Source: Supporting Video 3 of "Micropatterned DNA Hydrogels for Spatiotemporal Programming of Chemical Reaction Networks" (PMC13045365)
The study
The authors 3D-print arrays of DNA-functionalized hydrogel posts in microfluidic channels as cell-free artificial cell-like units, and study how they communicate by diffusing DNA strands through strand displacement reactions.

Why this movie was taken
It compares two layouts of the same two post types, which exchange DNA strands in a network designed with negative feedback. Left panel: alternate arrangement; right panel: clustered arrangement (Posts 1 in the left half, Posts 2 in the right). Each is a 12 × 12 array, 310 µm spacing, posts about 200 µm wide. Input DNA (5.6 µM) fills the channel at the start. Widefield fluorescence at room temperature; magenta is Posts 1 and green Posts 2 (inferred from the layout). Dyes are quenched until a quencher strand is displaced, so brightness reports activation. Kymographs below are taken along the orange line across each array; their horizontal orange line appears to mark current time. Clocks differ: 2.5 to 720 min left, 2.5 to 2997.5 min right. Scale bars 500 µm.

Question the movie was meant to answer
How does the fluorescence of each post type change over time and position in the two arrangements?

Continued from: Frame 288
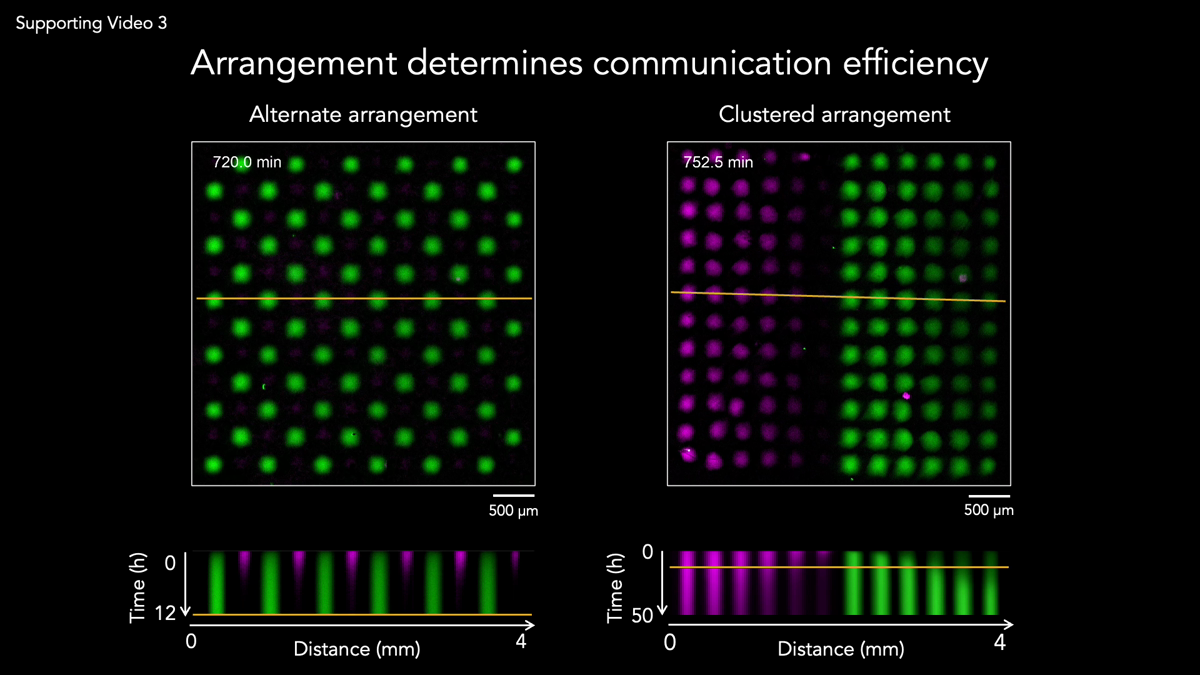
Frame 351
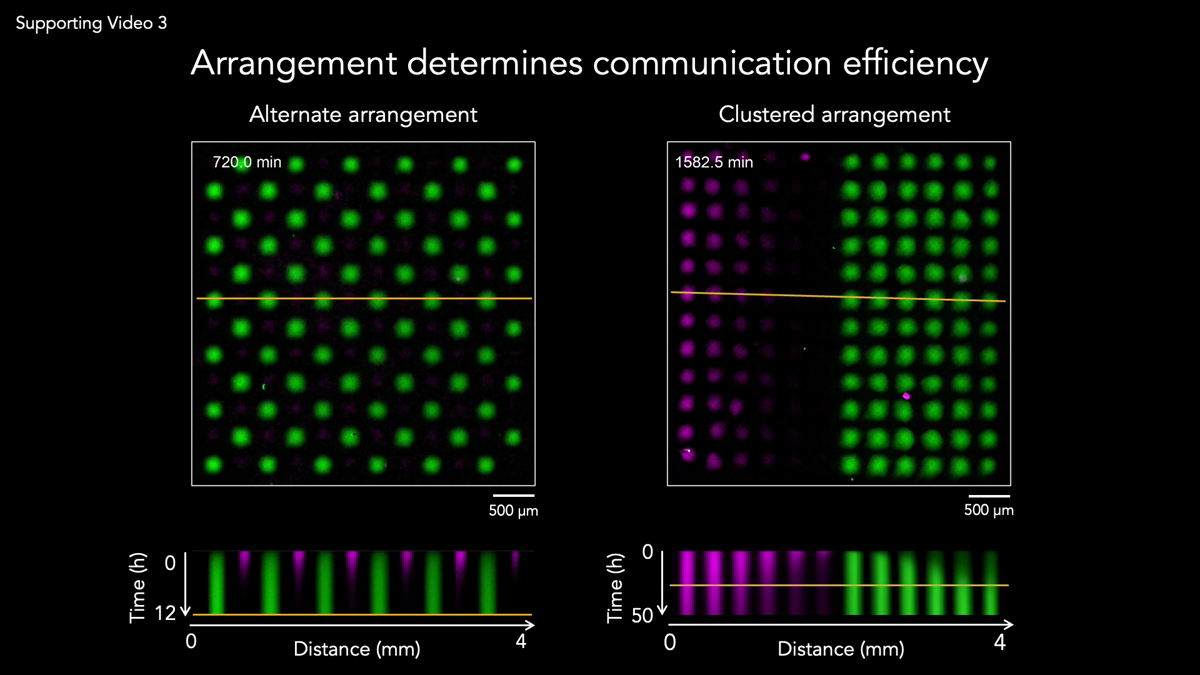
Activation has now crossed nearly the whole Posts 2 cluster, while shutdown still spreads only partway through Posts 1. The fourth Posts 2 column catches up by roughly 1,160 to 1,300 min, and the deeper interior posts nearly match it by 1,582.5 min. The fifth column reaches half its rise last, near 1,000 min, after the outermost column beyond it, so the final interior posts may be filled from both sides. Once nearer gels fill, activating strand probably passes to the last unreacted ones. Loss of boundary Posts 1 has therefore not starved this front; strand already released, or still arriving from Posts 1 farther back, was sufficient.

In Posts 1, the second column from the boundary becomes almost dark, the third fades to a weak glow and the fourth drops below half, leaving a graded profile. The fifth loses about a third. The rearmost holds steady until about 15 h and only then loses about a fifth, a delayed fall that fits late-arriving dilute inhibitor better than bleaching, which should have begun at once. Returning strand probably arrives slowly because newly activated Posts 2 lie ever farther away, and intervening Posts 1 consume it.

Posts 2 thus approach their plateau after about a day, versus about 7 h in the alternate array, yet Posts 1 shutdown remains incomplete.

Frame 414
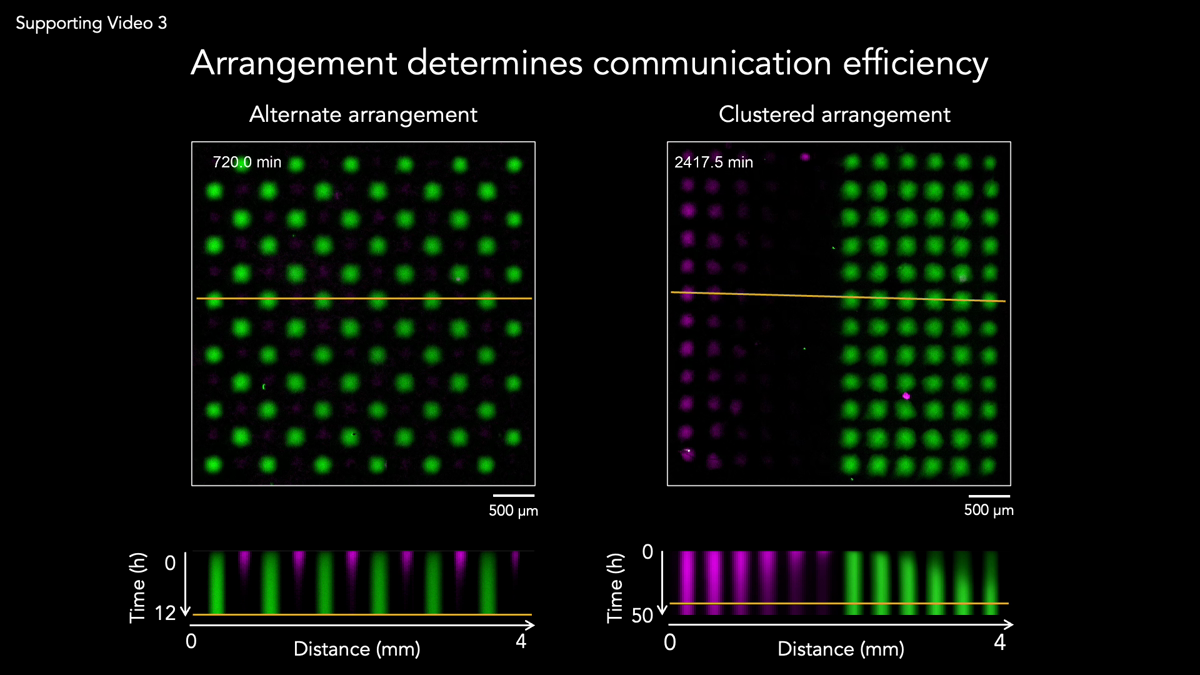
The clustered array now has one main process still running: Posts 2 settle on a nearly uniform plateau, the deepest columns gaining their last tenth or less, while shutdown keeps creeping deeper into Posts 1. If Posts 2 release inhibitor as they light up, most release should be over, so this late shutdown probably relies on strand still diffusing through or slowly leaving the gels.

The third Posts 1 column from the boundary goes almost dark and the fourth fades to a faint glow, about a fifth of its peak, between 1,582.5 and 2,417.5 min. The two farthest columns dim gradually but remain lit, and the fifth ends only about half as bright as the sixth. That gradient suggests dilute inhibitor now reaches the back. Bleaching could add a little, but the rearmost posts had been steady for their first 15 h.

One fourth-column post, printed slightly farther back, outlasts its column neighbours, perhaps through its position or through different loading or size.

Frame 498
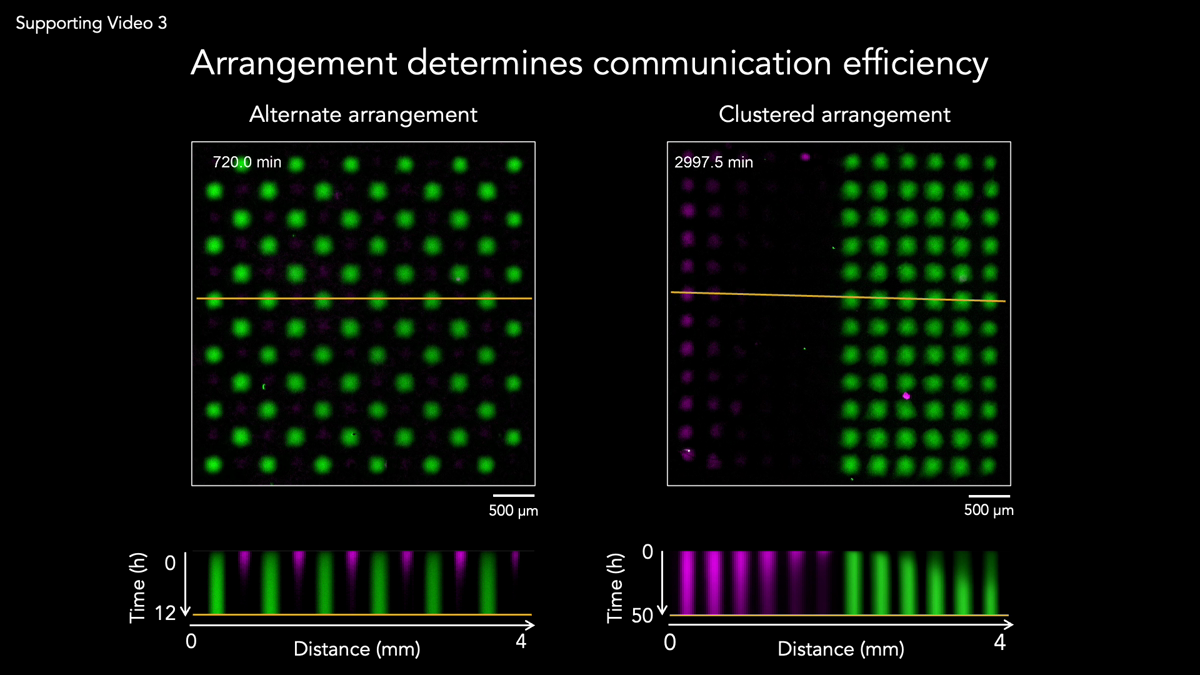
The clustered array ends its 50 h record with shutdown still reaching into the rear Posts 1, while Posts 2 hold their plateau. Between 2,417.5 and 2,997.5 min the fourth Posts 1 column from the boundary goes almost dark, apart from its displaced post, the fifth falls to a faint glow near a quarter of its peak, and the farthest dims to about half but stays clearly lit. The fade is slow and shows no sudden step, as expected if dilute inhibitor seeps through gels whose complexes are mostly re-quenched already. Each column passed half its peak later than the one before it, from about 4 h at the boundary to about 48 h at the back. Bleaching alone would not give that order or the long steady phase in the rearmost posts, though it may add a little to the late fading.

Both layouts therefore head toward the same state, Posts 2 on and Posts 1 off, without oscillation. Arrangement mainly sets timing and spatial pattern: partners one spacing away let Posts 1 switch off nearly together, mostly within 5.5 h, whereas clustering turns the same feedback into slow fronts that leave shutdown incomplete after 50 h.

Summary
Hydrogel posts act as cell-free stand-ins for cells, exchanging short DNA strands that diffuse, displace partners from anchored complexes and probably unquench or re-quench dyes. The inferred relay is that input activates Posts 1, Posts 1 activate Posts 2, and Posts 2 return a strand that silences Posts 1.

In the alternate array, Posts 1 were lit at 2.5 min, Posts 2 were glowing by 10 min, and Posts 1 peaked near 40 min. Posts 1 then dimmed everywhere in one smooth decay, to about half by 222.5 min, 30% by 325 min and 13% at 720 min, while Posts 2 neared their plateau by about 7 h and stayed on.

In the clustered array, Posts 2 nearest the boundary brightened first, and activation crossed nearly the whole cluster by 1,582.5 min. Posts 1 at the boundary began dimming within about an hour, but shutdown moved backward slowly and remained incomplete at 2,997.5 min, with the rearmost column at about half its peak. Neither array oscillated.

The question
Posts 1 rise quickly and then fall, whereas Posts 2 rise more slowly and stay on, in both layouts. Alternation makes these changes nearly synchronous across the array (222.5 and 720 min). Clustering turns them into gradients: at 752.5 min, Posts 2 are brightest near the boundary and lead along outer edges, while Posts 1 are darkest at the boundary; at 2,997.5 min, Posts 2 are nearly uniform but rear Posts 1 remain lit.

The movie answers the question about fluorescence clearly. It supports the mechanism only partly, because the diffusing strands are not seen and controls are absent. Bleaching is unlikely to explain the shutdown: rear Posts 1 in the cluster hold steady for about 15 h before fading, and columns fade in order from the boundary. The kymographs appear to be scaled differently from the images, so they are a poor guide to how much signal remains.

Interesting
First, both clustered fronts slow with depth. Posts 2 columns reach half their rise at about 1.1, 2.9, 6.4, 12 and 17 h, close to the square of distance for the first five columns, as in diffusion with an effective rate of roughly 20 µm²/s, several times below a typical free short strand. Gels probably capture activating strand and hold it back (moderate confidence). Varying complex density, or labelling the strand, would test whether the front slows with binding capacity.

Second, outer-edge Posts 2 lead many interior posts in the cluster (252.5 and 752.5 min), and the outermost column reaches half its rise before the fifth. Strand or residual input may bypass the gels through open channel. The top row began as the faintest, so illumination is an unlikely cause, although size or loading could differ (moderate confidence). Blocking that route, or omitting Posts 1, would separate these explanations.

Third, Posts 1 appear to shrink as they fade, but in the alternate array their fluorescent profile narrows by only about 10%, so the kymograph's strong taper is mostly dimming. Clustered columns narrow somewhat more, by roughly 15 to 30%. Inhibitor may be consumed from the gel edge inward, leaving the core lit longest; a thicker centre could mimic this (low confidence). Confocal sections normalised to a permanent reference dye, with varied post diameters, would distinguish them.

